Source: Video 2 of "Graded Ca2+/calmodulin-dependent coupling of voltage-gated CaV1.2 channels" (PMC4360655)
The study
The authors use electrical recording, calcium imaging and super-resolution microscopy in mouse heart muscle cells and in tsA-201 cells (a cultured human cell line) to ask whether neighbouring CaV1.2 channels act independently.

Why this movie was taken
One tsA-201 cell expresses CaV1.2 channels carrying either half of a split Venus fluorescent protein (VN or VC). If two tails meet, the halves can join, irreversibly. Venus is not what is shown here: the cell is filled through a patch pipette with Rhod-2, a calcium dye, plus EGTA, which keeps calcium signals local. TIRF imaging shows only the layer next to the coverslip. Left panel: before depolarization; right panel: the same cell after depolarization (to +60 mV in the matching figure). In both, voltage is held at −80 mV; the depolarization itself is not shown. External calcium is 20 mM. Colour gives change in calcium, 0 (dark) to 120 nM (white). Acquired at 100 frames per second; no clock is printed, and the file appears to repeat frames. Scale bars 3 µm.

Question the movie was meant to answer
Does calcium entry at the membrane differ before and after depolarization, and if so where and how often?

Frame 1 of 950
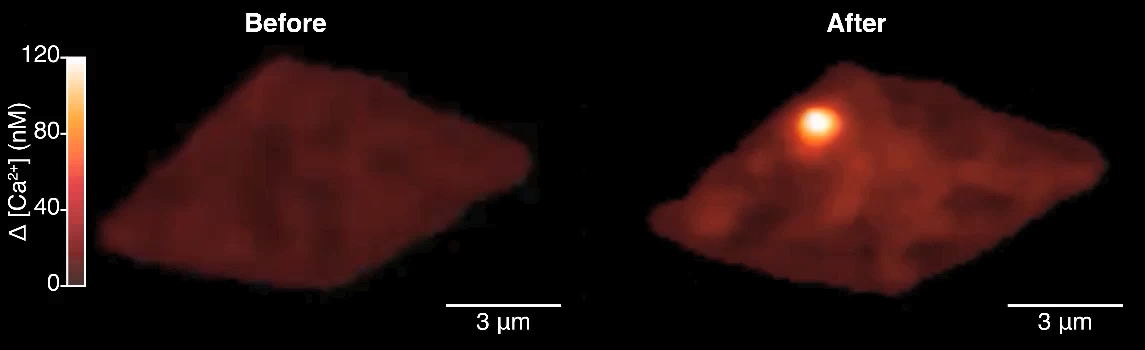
CaV1.2 channels in the surface membrane of this tsA-201 cell normally stay shut at −80 mV. Depolarization moves their voltage sensors and opens the pore, and calcium entering through it binds calmodulin on the channel's tail, which feeds back on gating. Here the tails carry Venus halves, so channels whose tails meet can become permanently joined, and the experiment asks whether joined channels behave differently once the voltage is back at rest. Openings should be rare at −80 mV, but any that occur pass a large current, because the negative voltage and 20 mM external calcium drive ions inward. Rhod-2 reports that entry, and EGTA captures calcium that diffuses away, confining each signal to its source.

Before depolarization, the membrane next to the coverslip is quiet, with low, nearly even calcium. Afterwards, at the same voltage, one site near the cell margin is admitting calcium: a spot about 1 µm wide reaches the top of the 120 nM scale while most of the membrane stays low. In earlier sparklet work with 20 mM calcium, one channel gave roughly 40 nM, so several channels are probably open together here. Store release is less likely in these cells, but one frame cannot exclude it, nor show how often the site fires.

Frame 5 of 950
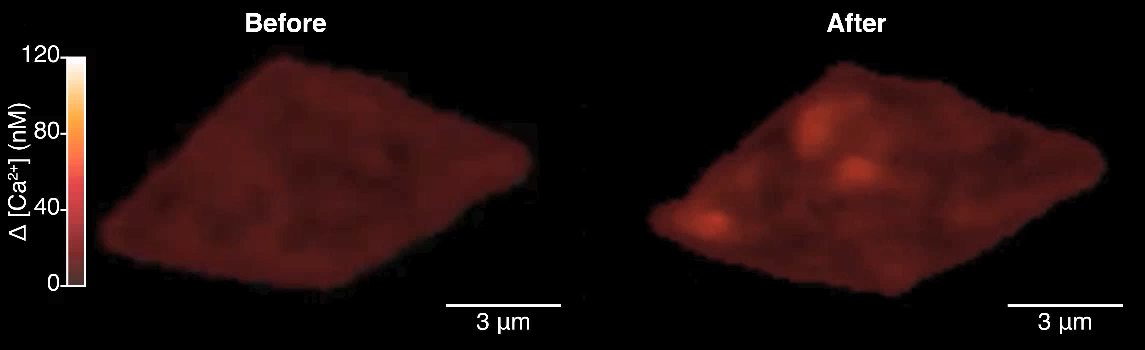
The channels at the margin site are closing, while weaker calcium entry appears at two other sites at the same resting voltage. The margin signal falls from the top of the scale to about 80 nM, then below 30 nM, within roughly 40 ms at most. Those levels fit channels shutting one or a few at a time, each removing about one channel's worth of entry, but EGTA and dye kinetics also shape the decay and a few samples cannot prove steps. The signal fades in place rather than spreading, as expected when EGTA captures calcium near its source.

Meanwhile one site near the cell's pointed end rises to about 40 nM, probably one channel, and then slips to about 30 nM. Another farther inward reaches only about 30 nM, too weak to count as an opening with confidence. The membrane between sites stays low, so these are probably separate channels or clusters rather than calcium diffusing from the margin. Before depolarization, the same membrane shows no comparable event, only low-level flicker.

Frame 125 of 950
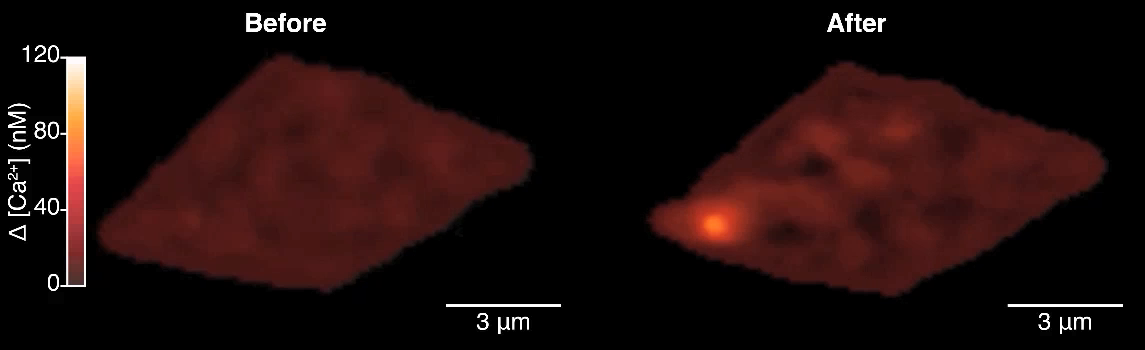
The margin cluster reopens at −80 mV almost as soon as it shut, and this time its channels keep calcium flowing. The signal returns to 80–100 nM, then stays at or above the top of the scale for about 0.2 s at most. At least three channels must be open or rapidly reopening, because EGTA would otherwise clear the calcium. The cluster then winds down in swings between about 30 and 85 nM, fires once more to about 85 nM and settles to background. As it falls quiet, the pointed-end site returns at about 55 and then 70 nM, one or two channels' worth. The two sites peak at different times, which argues against a cell-wide rise in calcium driving both. The inner site does not clearly return.

Independent channels that rarely open should seldom overlap for so long. Joined tails could let one opening promote its neighbour's, and an irreversible bond would explain why activity outlasts the depolarization. Dense packing or a persistently active gating mode remain alternatives, since Venus is not imaged here. Before depolarization, the membrane still shows only flicker over the same interval, at most about 1.2 s.

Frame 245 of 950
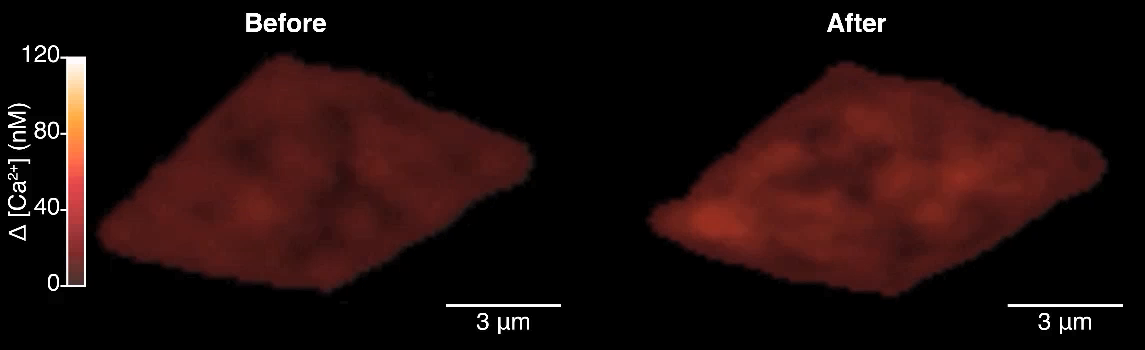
The pointed-end cluster fires in repeated bursts at −80 mV, then the membrane becomes mostly quiet. Calcium there climbs to about 90 nM, collapses to 30, returns to about 85 and fades. A later bout stays at 60–85 nM for nearly 0.2 s at most. Since EGTA should clear a local signal within tens of milliseconds, two channels probably stayed open or kept reopening rather than leaving calcium behind. The signal then drops to about 20 nM in one sample, and only weak rises, rarely reaching 40 nM, follow.

A new site less than 2 µm inward from the margin cluster climbs through about 40 and 60 to 100 nM within 40 ms at most, then drops at once to about 40 nM or less. Two or three channels probably opened in close succession there, as joined tails might allow. Toward the opposite end, faint rises of about 30 nM are too weak to count.

An irreversible tail bond need not hold pores open: joined channels can still shut, perhaps helped by calcium–calmodulin inactivation. Before depolarization, the membrane still shows only faint flicker.

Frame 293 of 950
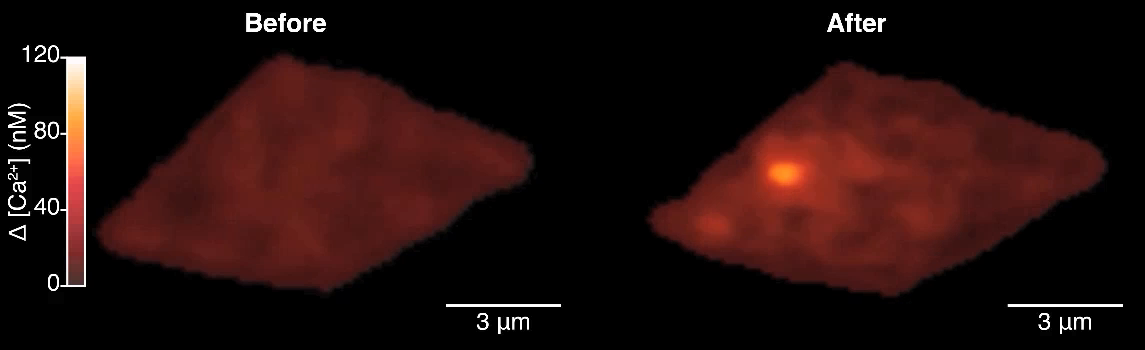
The pointed-end cluster resumes calcium entry at −80 mV, so the lull I described was only a brief pause. Its signal rises to about 55 nM, then nearly 70, dips to about 55, and peaks near 90, as expected if one channel and then two are open together.

Just as that signal collapses to about 35 nM, a second patch about 2 µm away jumps from background to roughly 95 nM within 20 ms at most, two or three channels' worth. A spot of about 40 nM appeared there shortly before and vanished, possibly a lone opening. The abrupt jump fits channels opening nearly together, as joined tails might allow, though openings a few milliseconds apart would look the same. The handover in timing could suggest that one site triggers the other. Calcium carried between them is unlikely, because the membrane midway stays at about 10–20 nM and EGTA limits spread, so coincidence is the simpler reading. A site farther inward also reaches about 45 nM just before the jump, probably one channel. Before depolarization, only flicker appears.

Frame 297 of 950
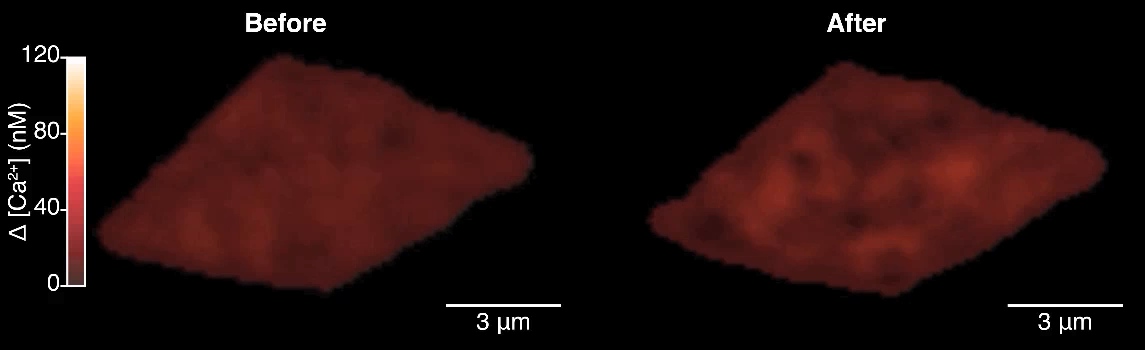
The two-channel patch shuts almost as abruptly as it opened. Its calcium signal drops from roughly 85 nM to a faint, diffuse 25–30 nM within about 20 ms at most, and by the last frame the site is no brighter than the membrane around it. No clear one-channel level of about 40 nM is caught on the way down, unlike the graded decline at the margin cluster. Joined channels closing together would produce this, but two independent closings a few milliseconds apart would look the same.

The rapid clearing shows that EGTA removes local calcium quickly once entry stops, which supports my reading that the pointed-end cluster's earlier 0.2 s signal needed continued opening. That cluster also falls silent here, though it was already weakening, so a shared cause is not needed. The faint patches left elsewhere, about 30 nM, are too weak and shifting to call openings. Before depolarization, the membrane stays quiet.

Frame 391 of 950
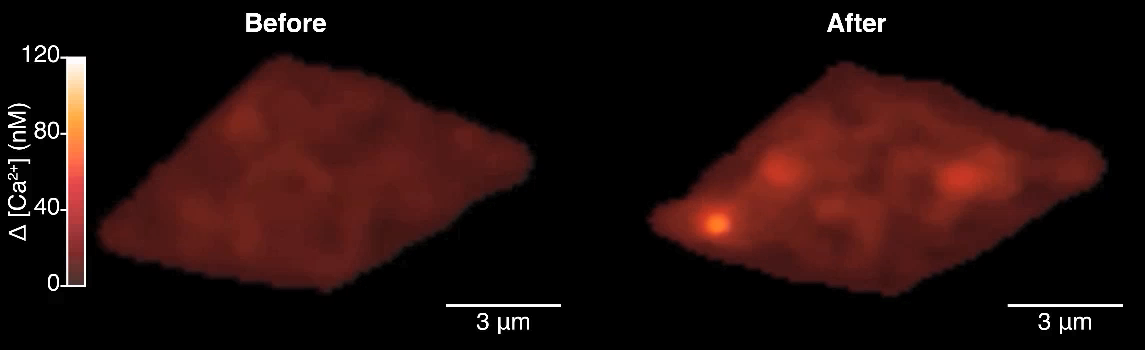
The channels keep returning to the same patches of membrane at −80 mV, and the sites differ in timing. The pointed-end cluster admits calcium to about 65 nM, falls silent, then returns to about 75 and later 70 nM, so one or two channels probably open there at a time. The patch 2 µm away fires twice, to about 95 and then nearly 90 nM, and each time returns near background within 40 ms at most. The pointed-end cluster is at one channel's level or below at both peaks, so any coupling probably acts within a cluster, as contact between tails would require.

That patch later shows only about 40 nM, probably a single opening, so its channels need not always open together even if some are joined. The inner site reaches about 60 nM once, at the same moment as a pointed-end burst. A site toward the opposite end holds about 55 nM across two samples and later returns to about 40 nM in the same place, suggesting another recurring site. Such overlaps are few enough to be coincidence. Before depolarization, the membrane shows only faint flicker.

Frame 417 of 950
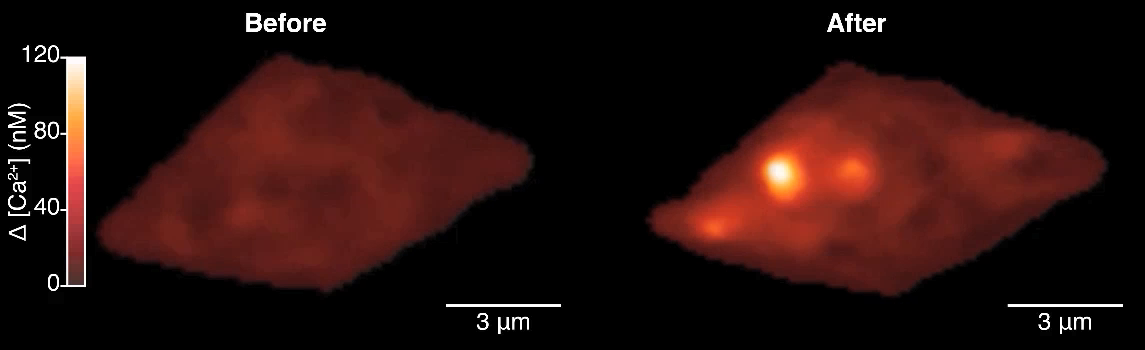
The patch about 2 µm from the pointed end recruits more channels than I credited it with. It reaches roughly 90 nM and returns near background within 20 ms at most. It then builds through about 40, 55 and 85 nM to the top of the scale over roughly 60 ms at most, and is still there when last sampled. My "two-channel patch" therefore probably holds at least three channels. The stepwise build-up contrasts with its earlier abrupt jump. It fits one channel after another joining in, which partial or variable coupling would give, although overlapping independent openings could look similar.

The pointed-end cluster fades, then returns to 80–95 nM before and while the patch builds, and weakens to about 50–60 nM as the patch peaks. Neither site consistently drives or silences the other. The patch's signal finally looks slightly elongated, perhaps because its open channels are spread out. About 2 µm farther inward, another site reaches about 65 nM, one or two channels. Before depolarization, the membrane remains at flicker level.

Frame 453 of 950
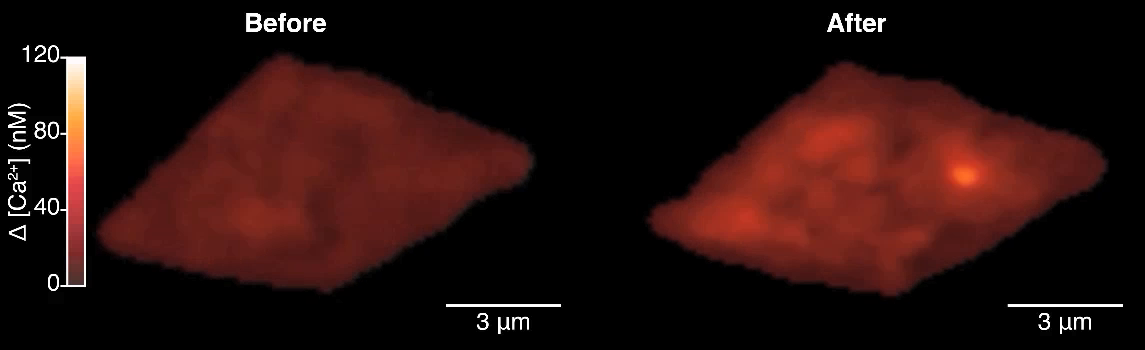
Three separate channel groups now admit calcium strongly at once, the most widespread activity so far at −80 mV. The inner site jumps from about 55 to roughly 100 nM, so it probably holds two or three channels. The patch beside it stays near 110 nM while the pointed-end cluster reaches about 100 nM.

Their later gating differs. The patch declines through about 65 nM to one channel's level within 60 ms at most, then reopens once to about 70 nM. The inner site drops to about 50 and returns to about 90 nM twice before fading, so its channels shut and reopen within tens of milliseconds. The pointed-end cluster peaks again at nearly 115 nM, at least two or three channels, holds 65–80 nM, probably by reopening, and weakens.

Sites that gate so differently probably act within their own clusters, although so much shared activity leaves some common influence possible. The modest rise between neighbours at their joint peak is probably overlapping signal edges. Toward the opposite end, the recurring site climbs from about 40 to 65 nM, one or two channels. Before depolarization, only flicker appears.

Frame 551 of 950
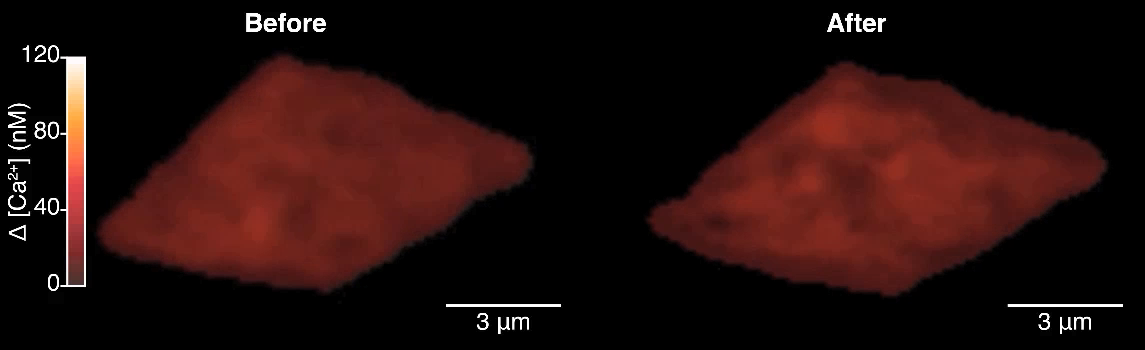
The channels keep switching between bursts of calcium entry and closure at −80 mV, and at the end of this stretch, at most about 1 s, every site is silent. The pointed-end cluster is most often active: it reaches about 75 nM, then 70, falls to background, returns to about 65, fades and shuts. One or two channels probably open there each time.

The site toward the opposite end strengthens to about 75 nM, probably two channels, then declines and returns weakly in the same place, which supports a fixed cluster. The patch 2 µm from the pointed end jumps from near background to about 80 nM for one sample, drops to about 45, and much later gives a lone 50 nM signal just before the silence. The margin cluster, quiet since early in the recording, returns once at about 45 nM, probably a single opening, so it still holds a channel able to open.

In the final quiet moment, the membrane looks much as it did before depolarization. A leaky membrane or lasting calcium overload is therefore an unlikely cause, whereas intermittent channel gating fits. Before depolarization, only flicker appears.

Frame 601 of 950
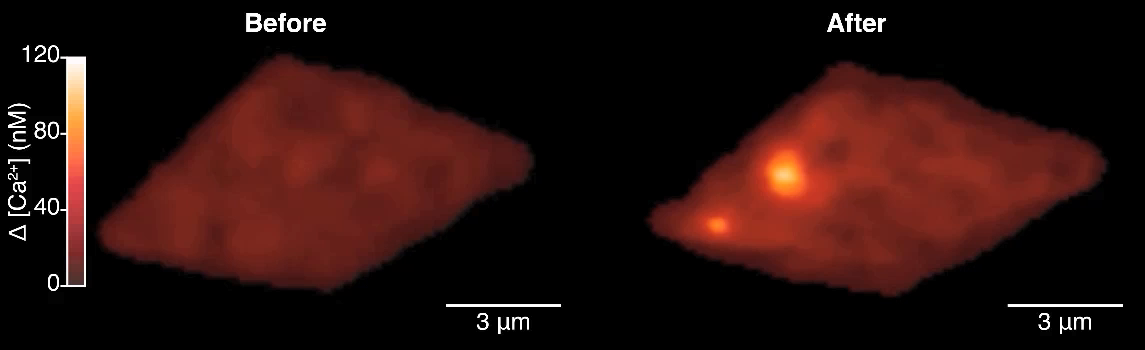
The silence is brief, under 0.1 s at most, and calcium entry returns at the same two places at −80 mV, so the channel clusters survived the pause. The pointed-end cluster returns first, climbing to about 55 nM and reaching that level again soon after. The patch 2 µm away then fires separate bursts of about 65 and 75 nM, each fading to 40 nM or less within about 20 ms at most, so one or two channels probably open there each time.

A site about 1 µm from the patch reaches about 80 nM in a single sample and is gone in the next, probably two channels opening together only briefly. The patch then climbs to about 95, dips to 60 and reaches about 100 nM, two or three channels' worth, while the pointed-end cluster reaches about 70 nM. One opening promoting its joined neighbours could produce the larger rises, but the dips show that the group does not stay locked open. Both sites are high together here, yet their earlier mismatched timing makes coincidence likelier than a shared trigger. Before depolarization, only flicker appears.

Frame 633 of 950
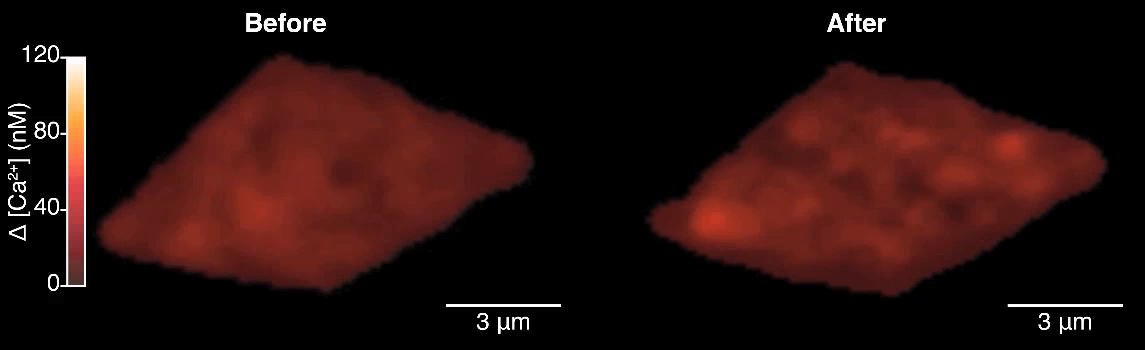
The patch's channels shut unevenly this time, unlike their earlier abrupt closure, so channels within a group can also stop separately. Calcium there falls from about 100 nM to 85, then to 40, recovers to about 65, and only then drops near background, all within roughly 0.15 s. Because EGTA clears local calcium quickly, the intermediate signals probably mean that one or two channels stayed open or reopened. That fits loose or partial coupling, or independent closings, better than channels locked into always gating together.

The pointed-end cluster drops from about 70 to 30 nM in one sample, then flickers and returns to nearly 70 nM twice, so one or two channels keep reopening there after the patch has shut. Near the opposite end, a site reaches about 40 nM, perhaps one channel. It lies more than 1 µm from the recurring site, so it is probably a different channel.

Before depolarization, no compact event appears, but a broad, faint signal has crept up from about 5 to 20 nM since the start. It may be baseline drift or slow calcium gain, and warns against counting the dimmest signals as channel activity.

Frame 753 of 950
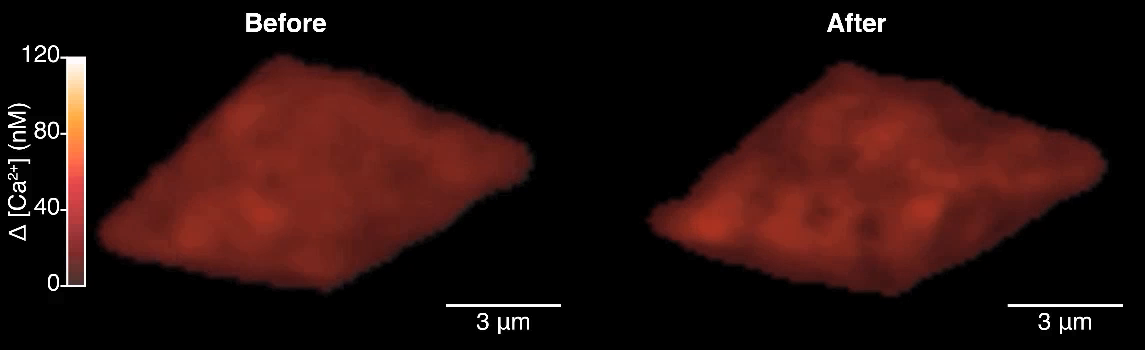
Most of the CaV1.2 channels stay shut through this stretch, at most about 1.2 s, and strong grouped openings are absent. The pointed-end cluster falls to background for about 0.3 s at most, then gives short returns in its old place to about 60 and 55 nM, each a single channel or at most two. The site toward the opposite end also reopens, to about 55 nM, and fades over further samples of about 45 and 40 nM, so that fixed cluster is still able to conduct. The patch 2 µm from the pointed end shows no clear event.

Faint rises of 30–35 nM elsewhere move from sample to sample and barely exceed the flicker before depolarization, so I would not count them as openings.

If tails are joined irreversibly, the bonds should persist through this lull, so joining alone cannot dictate activity; channels must still open by chance. Calcium-dependent inactivation is less likely to sustain the lull, because little calcium is entering. Activity may be waning, but it recovered after an earlier silence.

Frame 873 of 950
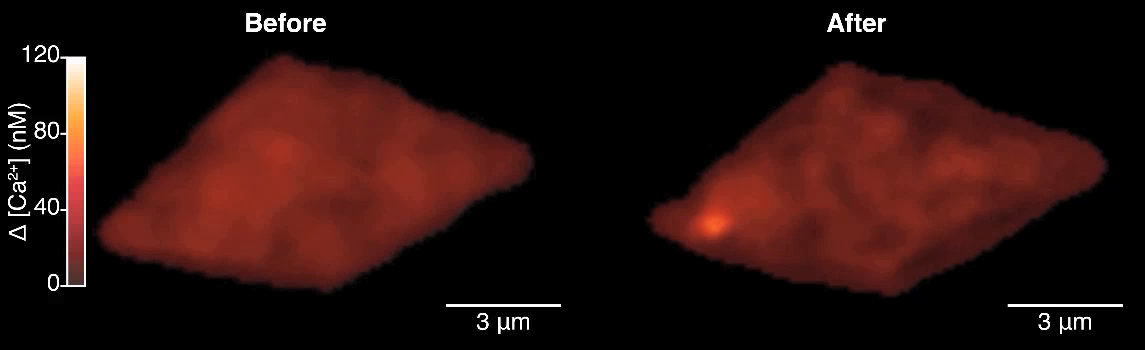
CaV1.2 channels can also open before depolarization, so the contrast is one of frequency rather than all or none. After only flicker in every earlier sample, one spot in the resting membrane flashes to about 70 nM, and about 0.16 s later at most it flashes again, to about 65 nM, within 0.2 µm of the same place. Each flash is gone in the neighbouring samples, so it lasts less than 40 ms. The surrounding signal has risen slowly to about 25 nM, which leaves roughly 40–45 nM of local entry, nearer one channel than two. A channel that opens twice, or a small cluster, is therefore active at rest. These flashes do not show that channels were already joined.

After depolarization, the pointed-end cluster briefly reaches about 60 nM, then stays mostly quiet for about 1 s at most before returning to about 60 nM, one or two channels. That return to the same place fits surviving channel groups that open intermittently. The patch 2 µm away shows no clear event.

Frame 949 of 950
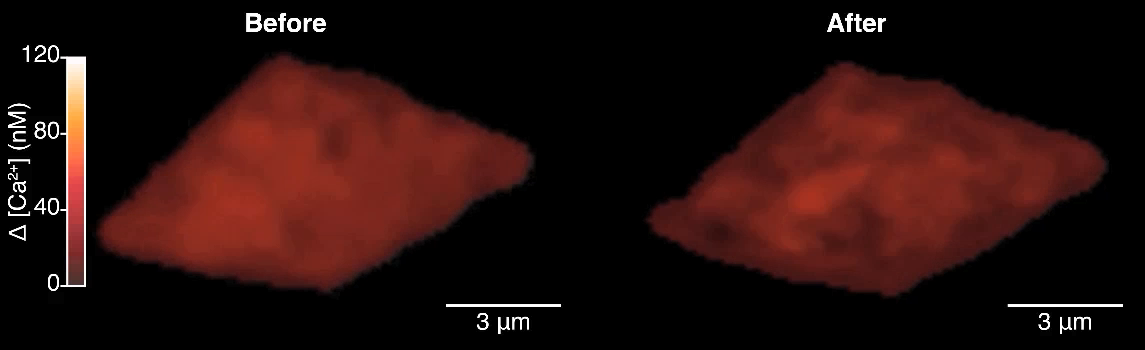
CaV1.2 channels at the pointed-end cluster give one of their strongest openings near the end of the recording, again at −80 mV. Bursts of about 60, 75 and nearly 90 nM come first, with weaker signals between. Then calcium jumps from about 50 nM to the top of the scale within 20 ms at most, so at least two further channels probably open almost together, as joined tails would allow. It declines smoothly, through about 100, 80, 50 and 25 nM, and reaches background about 0.16 s later at most. Earlier signals vanished in one sample, so slow clearance by EGTA is unlikely, and channels closing one after another fits better. The inner site opens once, to about 50 nM, during the decline. The 2 µm patch shows no clear event.

Before depolarization, the site seen earlier is weakly active again, at about 45 and then 50 nM over a raised baseline, so it recurs too. Calcium entry after depolarization is still far more frequent and stronger. Lasting tail-to-tail joining could explain this, but one cell without Venus images or an untagged control cannot prove it.

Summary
CaV1.2 channels should rarely open at −80 mV, but when they do, calcium rushes in, and EGTA keeps each signal local. Times are upper limits, since the file repeats frames. Before depolarization, the membrane was silent until one site flashed at 8.1 and 8.3 s (65–70 nM on a baseline of about 25 nM) and weakly again at 9.15 and 9.2 s. Afterwards, a few fixed sites opened repeatedly; the busiest returned to within about 0.1 µm of the same position. The margin cluster stayed at the top of the 120 nM scale from 0.1 to 0.3 s and last fired strongly at 1.0 s. The pointed-end cluster recurred throughout, and a patch 2 µm away was active from 2.9 to 6.1 s. Three sites were strongly active together between 4.2 and 4.5 s, yet shut on different schedules. All were briefly silent near 5.5 s, and weak or no activity dominated from 6.4 to 8.7 s. The pointed-end cluster then strengthened, jumped to the top of the scale at 9.3 s and declined to background by 9.5 s. Signals well above one channel's roughly 40 nM (38 nM for CaV1.2 in the same cell type and external calcium, PMC6407617) suggest grouped openings, perhaps by joined channels, but overlapping independent openings remain possible.

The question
Yes, calcium entry differs: in this cell it is far more frequent after depolarization and concentrated at a few fixed sites. Some part of the membrane exceeded 60 nM in 116 of 475 samples after depolarization, against 2 of 475 before. Frames 1, 293 and 417 show bright sites only after depolarization; frames 551 and 949 show that the sites can also be silent. The flashes before depolarization, at frames 813 and 829, make the difference one of frequency and size rather than all or none. The cause is only partly addressed: Venus joining is not imaged, there is no untagged control, and one cell cannot establish that joined channels cooperate. In later work on the related short CaV1.3 channel, Venus halves joined on depolarization in calcium but not in barium (PMC4869912), the kind of control this movie lacks.

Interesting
First, openings and closings varied within a single cluster. The 2 µm patch jumped to about 95 nM in one step and shut as fast near frame 295, but built up in steps before frame 413 and shut unevenly after frame 601. The pointed-end cluster's last event rose in one step but declined smoothly. Channels may be coupled loosely or in changing numbers. I am fairly sure of the contrast, less of the cause. Faster imaging with patch-clamp recording, fitted with a coupled-gating model, could test this.

Second, the margin cluster gave the longest saturated signal of all, then only a single weak return, at about 4.9 s. Its channels may have inactivated, dispersed or been internalized, or simply stayed shut by chance. My confidence is low. Longer recordings with channel tracking, and barium replacing calcium during the imaging to reduce calcium-dependent inactivation, would help separate these.

Third, the site active before depolarization fires repeatedly in one place, yet none of the strongest sites afterwards matches it; it lies nearest a spot that fired briefly near 5.9 s, although aligning the two panels is uncertain by about 0.3 µm. The strong clusters may therefore have formed, or become active, during the depolarization. I am sure the site recurs, less sure of the match. Mapping events against Venus and super-resolution channel images before and after depolarization would show whether sites are pre-formed.

